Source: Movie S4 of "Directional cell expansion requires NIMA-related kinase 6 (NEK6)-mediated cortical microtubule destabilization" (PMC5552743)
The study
The authors ask what NIMA-related kinase 6 (NEK6) does in plant cell growth and in the organization of cortical microtubules, the microtubules lying just inside the plasma membrane. They compare wild-type Arabidopsis thaliana with nek6-1, a severe loss-of-function mutant, using live imaging of fluorescent tubulin.

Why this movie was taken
It is part of the time-lapse analysis of individual cortical microtubules in the mutant. It shows part of one hypocotyl epidermal cell of a nek6-1 seedling expressing the microtubule marker GFP-TUB6 (a GFP-tagged β-tubulin), shown in greyscale with microtubules bright. Single panel, spinning-disk confocal, one image every 3 s; the printed clock runs from 0 to 165 s. A small circle added by the authors marks the plus end of one microtubule. The scale bar is probably 2 µm, as in the matching figure panel; its length is not stated for the movie itself. No wild-type cell is shown here.

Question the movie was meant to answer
How do the position, shape and length of an individual cortical microtubule change over time in a cell lacking NEK6 function?

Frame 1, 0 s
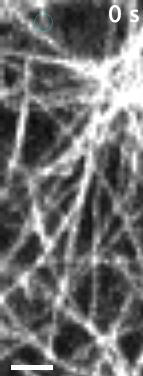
Just inside the plasma membrane of this hypocotyl epidermal cell lies the cortical microtubule array, polymers of α/β-tubulin made visible by incorporated GFP-TUB6. In plant cells generally, these microtubules are anchored to the membrane along their length, so they move mainly by adding and losing subunits: the plus end switches between growth and shrinkage, while the minus end stays put or slowly loses tubulin. Ends that meet another microtubule at a shallow angle tend to bundle with it; steeper encounters lead to crossover or catastrophe. The array in turn guides cellulose deposition, and hence the direction of growth. Other work indicates that NEK6 associates with microtubules and phosphorylates β-tubulin, so the movie asks how one microtubule behaves without that kinase.

At 0 s the mutant's array is a dense mesh without a single shared orientation. Thick, bright strands, probably bundles, fan out from a strongly labelled convergence at one side, where crowding or saturated signal hides individual polymers; fainter strands between them could be single microtubules. The marked plus end lies in a sparse area, at the tip of a short visible segment that extends out of view, with open cortex ahead of it. One frame cannot show whether it is growing, paused or shrinking.

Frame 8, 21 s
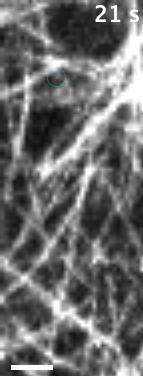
The marked microtubule is growing at its plus end: GFP-TUB6 signal extends behind the advancing tip from 0 to 15 s, so tubulin is being added. If the bar is 2 µm, the mark advances about 2.7 µm in 21 s, roughly 8 µm/min, toward the fast end of rates reported for plant cortical microtubules. Without a wild-type cell, that speed cannot be assigned to NEK6 loss.

The tip meets a brighter transverse strand steeply at about 12–15 s and, by the authors' mark, emerges beyond it by 21 s without a lasting pause. This fits crossover rather than catastrophe, although the tip is faint past the crossing. The polymer also bends as it extends, perhaps because its leading part is weakly anchored.

Its neighbours are remodelling too. A strand lengthens obliquely toward the crossing. The left arm of the transverse strand dims along most of its length within 3 s, between 15 and 18 s. That is too fast and too even for tubulin loss from one end, so the arm probably moved away from the membrane or out of focus.

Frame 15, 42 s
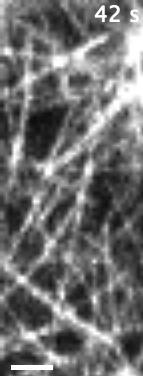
The marked microtubule keeps growing after its encounter, which confirms the crossover: from 27 to 39 s a short GFP-TUB6 segment lengthens beyond the transverse strand, behind the advancing mark. If the bar is 2 µm, the mark advances about 1.6 µm between 21 and 39 s, near 5 µm/min and slower than before the crossing. At 42 s the authors' mark is absent and the visible end hooks sideways. Its leading part may have swung off its path, as expected if that part is poorly anchored, but shortening beside an unrelated polymer would look similar in one frame.

The oblique neighbour also crosses this junction and extends about 2.6 µm into formerly sparse cortex, probably by plus-end growth, although sliding is possible. The left arm of the transverse strand brightens again along its earlier path by 30 to 33 s, so it had probably left the focal plane rather than depolymerized. By 36 s a thin strand diverges from the end of the thick bundle, either newly growing or splaying away. The major bundles largely keep their positions, so most remodelling here involves finer polymers and free ends.

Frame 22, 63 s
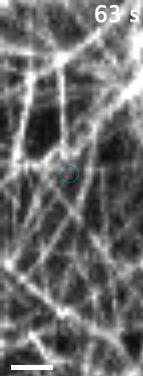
The marked microtubule enters a fast growth run and meets a second obstacle, the thick oblique bundle. From 45 to 63 s the mark advances about 3.4 µm (if the bar is 2 µm), near 11 µm/min and faster than before. GFP-TUB6 signal fills in behind it as a continuous polymer, so this is plus-end assembly rather than sliding. Growth straight out of the hooked shape argues against sustained shortening at 42 s. The leading part bows sideways at 54 s and straightens by 57 s, consistent with loose anchoring until it attaches or meets the bundle.

The tip reaches the bundle around 60 s and is marked beyond it at 63 s, without an obvious pause. A second crossover is likely, but the polymer past the bundle is still faint.

The bundle also reorganizes: its outer part dims and kinks, while a finer neighbour joins it by about 48 s, through growth into it or polymers peeling away. By 51 s a diagonal strand, probably growing, crosses that neighbour.

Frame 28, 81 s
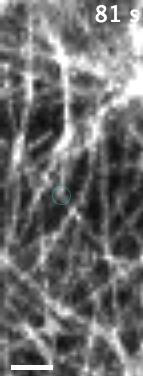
The marked microtubule has crossed the thick bundle, but its growth first slows on the far side. From 63 to 78 s the mark advances only about 0.5 µm (if the bar is 2 µm), near 2 µm/min. By 75 to 78 s a nearly straight GFP-TUB6 polymer runs unbroken from the first crossing, through the bundle, to the mark. This confirms the second crossover and makes about 5.5 µm of one microtubule traceable. The mark then jumps about 0.6 µm by 81 s, perhaps a return to fast assembly, though re-marking a faint tip could contribute.

The first junction behind it comes apart. The oblique neighbour's far arm disappears between 72 and 75 s, probably too fast for end-on depolymerization alone, so detachment or a focus shift is likely. The strand entering the junction from the side where the microtubule started now joins the marked shaft in a smooth curve, so it is probably the microtubule's own older part. By 81 s the shaft near this junction has shifted about 0.15 µm toward the convergence, a first hint that it is not firmly held. The sharp bend at the thick bundle probably belongs to the bundle's outer part, which has separated from its neighbour and meets the shaft there. The marked polymer itself still runs nearly straight to its tip.

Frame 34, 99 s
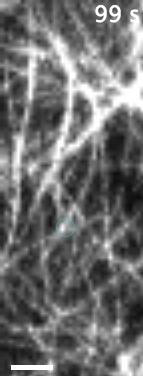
The marked microtubule resumes fast growth, stalls at a third obstacle, and bows behind the stalled tip. From 81 to 90 s its plus end advances about 1.3 µm (if the bar is 2 µm), near 9 µm/min, which supports renewed assembly as the explanation for the earlier jump. At about 90 s the tip reaches the oblique strand ahead, and forward progress nearly stops until 99 s while the mark shifts sideways by up to about 0.5 µm. No sustained shortening follows, so contact has not triggered visible catastrophe.

The shaft is no longer straight. Its older part moves about 0.3 µm toward the convergence from 81 to 99 s, the part near the thick bundle moves the opposite way, and from 90 to 99 s its largest offset from a straight line to the tip grows from about 0.25 to 0.75 µm. In wild-type Arabidopsis, a poorly attached microtubule whose tip stalled at another one also bent, presumably because assembly continued (PMC4715342). The same could be happening here, although streaming or pull from neighbouring bundles could bow it too.

Near the convergence, hazy signal gives way from 93 s to shifting thick links. By 99 s the thick bundle and the bowed shaft meet in a Y, so the marked polymer is part of this regrouping.

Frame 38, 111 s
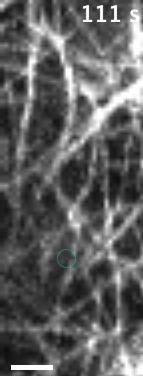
The marked microtubule gets past its third obstacle while its shaft stays bowed. From 99 to 105 s the mark advances about 1.3 µm (if the bar is 2 µm), near 13 µm/min, and a short GFP-TUB6 segment reaches toward it by 105 s. This fits renewed plus-end assembly and a third crossover, although the polymer beyond the strand stays faint. Net advance then falls to about 0.3 µm over 6 s while the mark swings roughly 0.45 µm sideways and back, though uncertain marking of a dim tip could contribute.

The bow has not relaxed, so this is a lasting distortion rather than a brief wobble. By 108–111 s the shaft curves toward the convergence, bends where the thick bundle runs alongside it, and turns back in a thin leading segment toward the mark, roughly 0.8–1 µm off a straight line. Contact with the bundle may help hold this bend. The shaft's older part meets the neighbouring upright strand in an arch by 111 s, probably through sideways movement or zippering.

Between 108 and 111 s, the lower part of the upright strand and the mesh beside it dim by about a third, while the opposite side of the cell keeps its signal. That is too fast for depolymerization, so this cortex probably left the focal plane.

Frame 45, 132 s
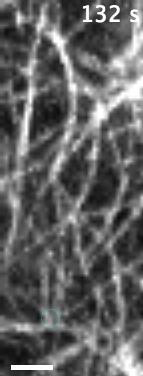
The marked microtubule returns to sustained plus-end growth after one more lateral jump, while its older part stays bowed. The mark shifts about 0.5 µm sideways by 114 s, then advances about 3 µm by 132 s (if the bar is 2 µm), near 10 µm/min, with no clear pause or shrinkage. Thin GFP-TUB6 signal trails it, most clearly at 126 s. By 132 s the mark lies between two faint, nearly parallel strands, so the leading polymer's identity is less certain. The tip has now reached a fourth obstacle, a brightening transverse strand, and the outcome is not yet visible.

The main bend of the shaft stays in nearly the same place as the tip moves on, so it is probably held there, by the thick bundle or by remaining attachments, and the tip does not carry it forward. The brighter shaft may include other microtubules running alongside.

The lower part of the upright strand reappears gradually from 117 s along roughly its earlier path, supporting the view that it had left focus rather than depolymerized. The thick bundle splays away from the shaft from 117 s. By 132 s its bright part ends at a node with a finer strand leading away, while the marked shaft runs on to its bend without it. Existing polymers probably separated and regrouped, though some disassembly is possible.

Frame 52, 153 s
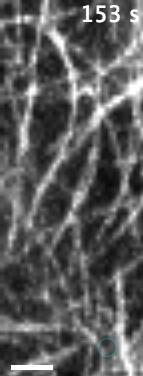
The marked microtubule buckles much farther while its tip is deflected along the fourth obstacle. The mark travels about 3 µm from 132 to 153 s (if the bar is 2 µm), mostly alongside the transverse strand until 150 s and in uneven steps, with almost none between 141 and 144 s. Behind it the bend swings out the opposite way. From 132 to 144 s it moves about 2 µm, and the polymer's largest offset from a straight line grows from roughly 0.5 to 2.2 µm, then to about 2.6 µm by 150 s. By 144 to 150 s the bowed shaft can be followed through the bend into a thin, straight diagonal that leads toward the mark, so these look like one distorted microtubule.

From 138 to 144 s this path lengthens by about 1 µm although the mark advances only about 0.4 µm. New tubulin was therefore probably taken up in the bow instead of forward travel, as expected if a growing end is held and its shaft is poorly attached. Streaming could also push the shaft outward, and part of the bend's extension may belong to other polymers alongside it. By 153 s the mark lies beyond the transverse strand, which favours another crossover over bundling along it. Haze at the convergence clears to reveal thin links, possibly helped by refocusing.

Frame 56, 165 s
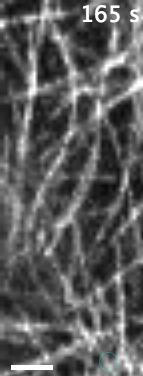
The marked microtubule slows but does not visibly shorten, and its shaft stays bowed. Its mark stays put until 156 s, advances about 0.5 µm (if the bar is 2 µm) while swinging sideways and back between 156 and 162 s, then stops again, for a net advance of about 0.7 µm in 12 s, near 3.5 µm/min. It stays beyond the fourth obstacle, favouring crossover, but the strands meeting behind it hide the connecting polymer, so a pause cannot be told from an ambiguous mark. At 159 s the shaft still lies about 2.6 µm off a straight line to the tip, so the distortion has neither relaxed nor been removed by depolymerization.

The neighbouring upright strand near the mark dims while its free end extends about 2 µm, a rate plausible for plus-end growth. Near the convergence, the thick bundle thins as an adjacent link thickens, probably through regrouping of existing polymers, with focus contributing.

Over 165 s, this nek6-1 microtubule lengthened in bursts, passed several obstacles and bowed far out of line, without sustained shrinkage. That would fit weak depolymerization and loose anchoring, but one polymer without a wild-type control cannot establish NEK6's role.

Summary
Cortical microtubules grow and shrink mainly at their plus ends, while membrane attachment normally holds the polymer in place. In this nek6-1 cell, the marked plus end advances in bursts. If the bar is 2 µm, it ends about 17 µm from its start, averaging roughly 6 µm/min. It probably crosses a transverse strand (12–21 s), a thick bundle (60–63 s, with a continuous polymer to the mark by 75–78 s) and an oblique strand after a stall (90–105 s). At the fourth obstacle (132–153 s) it is deflected sideways, probably crosses, then slows until 165 s. No sustained shortening is visible, although the tip is unmarked and hooked at 42 s and often faint later. Meanwhile its older shaft, nearly straight at 75–78 s, becomes bowed: about 0.75 µm out of line by 99 s, bent beside the thick bundle until 132 s, and about 2.6 µm out of line by 150 s. The surrounding bundles also separate and regroup. Some changes are too fast for end-on assembly or disassembly, so polymers probably move or zipper, with focus shifts contributing.

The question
The movie answers this largely for one microtubule. Its plus end travels far through the cell in uneven steps, and polymer behind it at 15, 39, 63 and 78 s shows that growth drives much of this travel. Its shape changes from nearly straight to a large lasting bow, beginning at the 90–99 s stall and growing sharply at 132–150 s. The path from near the first crossing to the tip lengthens from about 5.4 µm at 75 s to about 7.9 µm at 99 s and 14 µm at 150 s, near 7 µm/min. Total length cannot be measured because the minus end is never seen, and the thin link between bend and tip is uncertain between about 111 and 138 s. Bowing and sideways swinging mean that mark displacement does not equal added tubulin. One polymer without wild type cannot show that NEK6 loss causes any of this.

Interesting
First, the shaft bows most when the tip is held at an obstacle (90–99 and 138–144 s). A growing but blocked end would compress and buckle a weakly attached shaft, and such bending during a stall has been described in wild-type Arabidopsis (PMC4715342). I am fairly confident of the distortion, less of its cause, since streaming or neighbouring bundles could also push it. Tip-to-membrane distance by TIRF, with and without actin disruption, in wild type, nek6-1 and rescued plants would test this.

Second, three or four probable crossings occur without visible catastrophe, with delays ranging from none to about 9 s. In clasp-1, where attachment is weaker, microtubules cross more and undergo catastrophe less at encounters (PMC4715342), so loose anchoring alone could explain this. Crossings also outnumber catastrophes in wild type there, so confidence is low with one polymer. Scoring many encounters by angle in both genotypes, with EB1 and katanin markers, would help.

Third, the bowed microtubule persists to the end. The legend of a companion movie places NEK6-GFP at the shrinking end of another detached, distorted microtubule, so NEK6 may normally help remove such polymers. This movie shows only that one survived for 165 s without NEK6 function. Comparing how long bent microtubules last in wild type and mutant would test it.

